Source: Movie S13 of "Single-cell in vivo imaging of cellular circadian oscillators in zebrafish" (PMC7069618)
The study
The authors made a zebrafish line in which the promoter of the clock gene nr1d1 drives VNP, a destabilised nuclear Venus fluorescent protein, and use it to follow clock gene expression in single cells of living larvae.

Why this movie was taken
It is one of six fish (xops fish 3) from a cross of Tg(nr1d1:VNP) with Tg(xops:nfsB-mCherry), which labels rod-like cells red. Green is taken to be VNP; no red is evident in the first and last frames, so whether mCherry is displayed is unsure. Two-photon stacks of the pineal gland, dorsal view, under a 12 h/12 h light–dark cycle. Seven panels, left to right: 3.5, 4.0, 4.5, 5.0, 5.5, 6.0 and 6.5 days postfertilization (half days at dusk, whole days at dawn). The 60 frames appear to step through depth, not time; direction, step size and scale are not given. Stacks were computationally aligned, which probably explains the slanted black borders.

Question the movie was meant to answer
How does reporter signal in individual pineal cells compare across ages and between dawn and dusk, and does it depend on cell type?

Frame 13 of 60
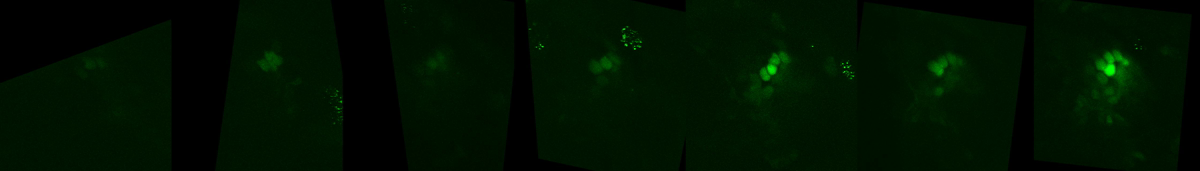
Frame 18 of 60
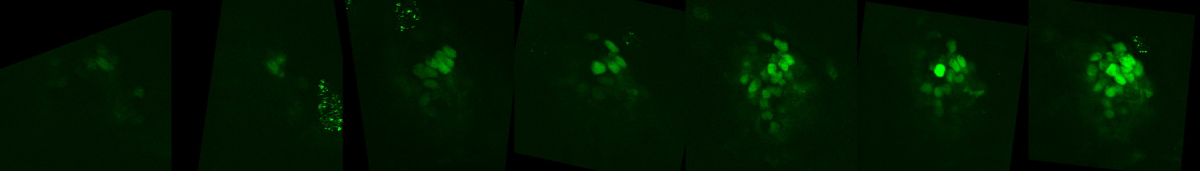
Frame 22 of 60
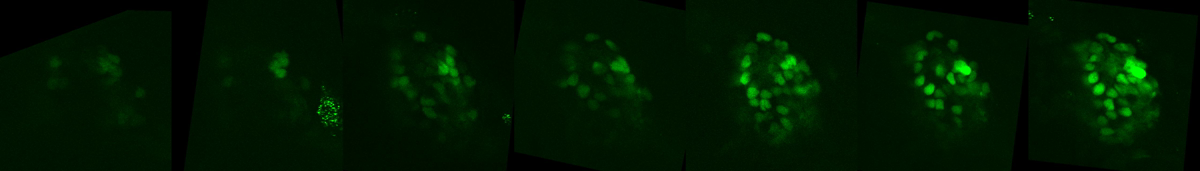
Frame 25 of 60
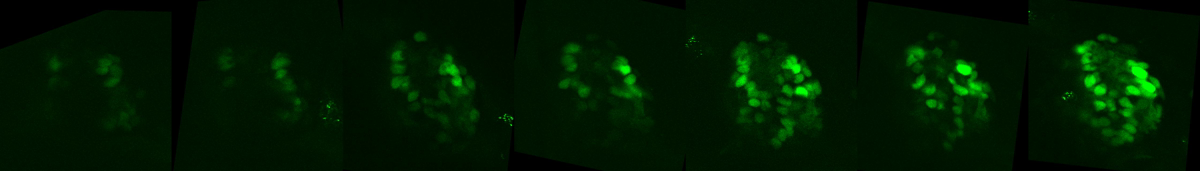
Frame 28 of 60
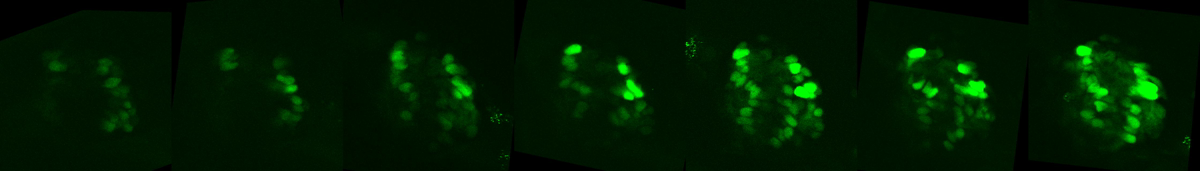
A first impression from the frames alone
VNP is higher at dusk than at dawn, although nr1d1 mRNA is known to peak near lights-on. Seen: with each matched nucleus taken at its own brightest plane, the notes record 28 of 29 rising from 5.0 to 5.5 days, 23 of 32 falling by 6.0, and 26 of 27 rising by 6.5. The 4.5 to 5.0 fall is weaker (16 of 24). Known: larval nr1d1 mRNA is highest around dawn. Inference: VNP translation, maturation and persistence may shift the reporter into the day, so it could peak between dawn and dusk and still read higher at dusk. The median fall overnight, to about 0.75, is modest for a destabilised protein. Promoter output may therefore continue through the low phase, or VNP may last longer in these cells than expected.

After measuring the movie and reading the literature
Clock reporter glows brightest near dusk, as published
In this young zebrafish most measurable pineal cells glow more at dusk than at dawn although the reporter's own RNA is highest at dawn, but the source paper already plots both facts, and the cause of the gap remains untested.

The tests that would explain the finding, VNP decay after a translation block and pineal mRNA through the day, cannot be run on these movies, so its cause is untested.

The observation itself holds in this fish. Among matched, unclipped nuclei, 16 of 16 rose from 5.0 to 5.5 days (median 1.70), 11 of 15 fell by 6.0 (0.80) and 15 of 15 rose by 6.5 (1.62), with medians in the same direction at all depths. Choosing cells from one panel biases a ratio, so I seeded from each side in turn: these three steps kept their direction. The 4.5 to 5.0 day fall is weak: 14 of 16 matched cells fell, but 14 of 31 rose when seeded later, and whole-panel signal did not fall. Clipped cells are excluded. Background was flat, and the paper states near-constant laser power.

Other movies agree in part. Two fish sampled every 2 h peak at ZT10.8 (36 of 45 cells) and ZT12.4 (39 of 44). Of two more fish of this cross, S12 shows both daytime rises but a seeding-dependent night fall, and S14 lacks the 5.5 to 6.0 day fall (11 of 13 cells rose). Growth probably masks it; that is inference. One fish raised in darkness rose without alternating. The first reader's idea of a peak between dawn and dusk is right only in that the peak may lie an hour or two before dusk in S18.

All this is in the source paper. Fig 1b shows nr1d1 and VNP mRNA highest at dawn and Fig 1e fluorescence highest at dusk. Figs 3 and 4 repeat the dusk peak in pineal cells, and Fig 5 its loss in dark-raised fish. The rebuttal says the two sampling times were chosen because of that peak.

What the parts I read do not discuss is the size of the gap. Maturation and persistence do push fluorescence later, but one constant decay step lags a sinusoidal input by less than 6 h (1.4 h for a 1 h half-life, 4.4 h for 6 h), against roughly 12 h here. Either whole-larva mRNA does not represent pineal cells, or there are more slow steps, or translation or degradation is rhythmic. Tectal and cerebellar fluorescence is also high at dusk, which counts against a purely pineal cause. The night fall to 0.64-0.75 of peak fits either continuing production or a stable protein.

I found no pineal nr1d1 mRNA time course in the papers searched by keyword. This is a published result with a caution: reporter phase should not be read as gene phase.

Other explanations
1. Persistence and maturation alone explain the gap (about 25%): right direction; needs several slow steps, since one gives under 6 h. A night fall to only 0.64-0.75 fits a long-lived protein as well as continuing production. Untested.
2. Rhythmic translation or rhythmic VNP degradation (about 20%): would allow antiphase; untested.
3. Gain, depth or registration artefact (about 5%) for the main movie: background flat, laser stated as 33-35 mW, same direction in depth thirds, absent in the dark-raised fish under the same analysis. Detector gain was not verified.
4. Developmental growth only (<3%): does not give the main movie's 5.5->6.0 fall, seen with either seeding.
5. Matching or peak-choice bias: real, up to 1.5 fold in the main movie and about 3 fold in S14, where it changes the direction of steps; it does not in the main movie.

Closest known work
PMC7069618 (source, opened): same fish line, same dusk peak, same dawn mRNA; in the parts read it does not reconcile them. What is left as new is only the arithmetic that one decay step cannot span the gap.
PMC4299496 (opened by keyword): same VNP reporter with the Rev-Erba promoter in mouse NIH3T3 cells; says Rev-Erba is maximal at CT6 in mouse liver. Different organism; no half-life in the passages returned.
PMC3527293 (opened by keyword): zebrafish pineal circadian transcriptome; no nr1d1 phase in the text returned.
PMC5147766 (opened by keyword): zebrafish pineal transcriptome with blocked clock; reverbb2 listed, no nr1d1 phase returned.
PMC4009245 (not opened, abstract only): review of the zebrafish pineal clock.
PMC8366988 (correction to the source): not available.

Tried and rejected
Whole-panel brightness as the measure: confounded by growth and clipping, and does not show the 4.5->5.0 fall. Mutual matching alone: may favour bright cells, so repeated with seeds from either panel. Calling S12 and S14 repeats: withdrawn, because the 5.5->6.0 fall is seeding-dependent in S12 and missing in S14. VNP half-life from the night fall: rejected; continuing synthesis makes it an upper bound, and the image values (median half-time 18-26 h) use noisy window maxima. Pineal nr1d1 mRNA phase in papers: not found. One script failed on syntax. Other DD and LD_DD movies were not opened.

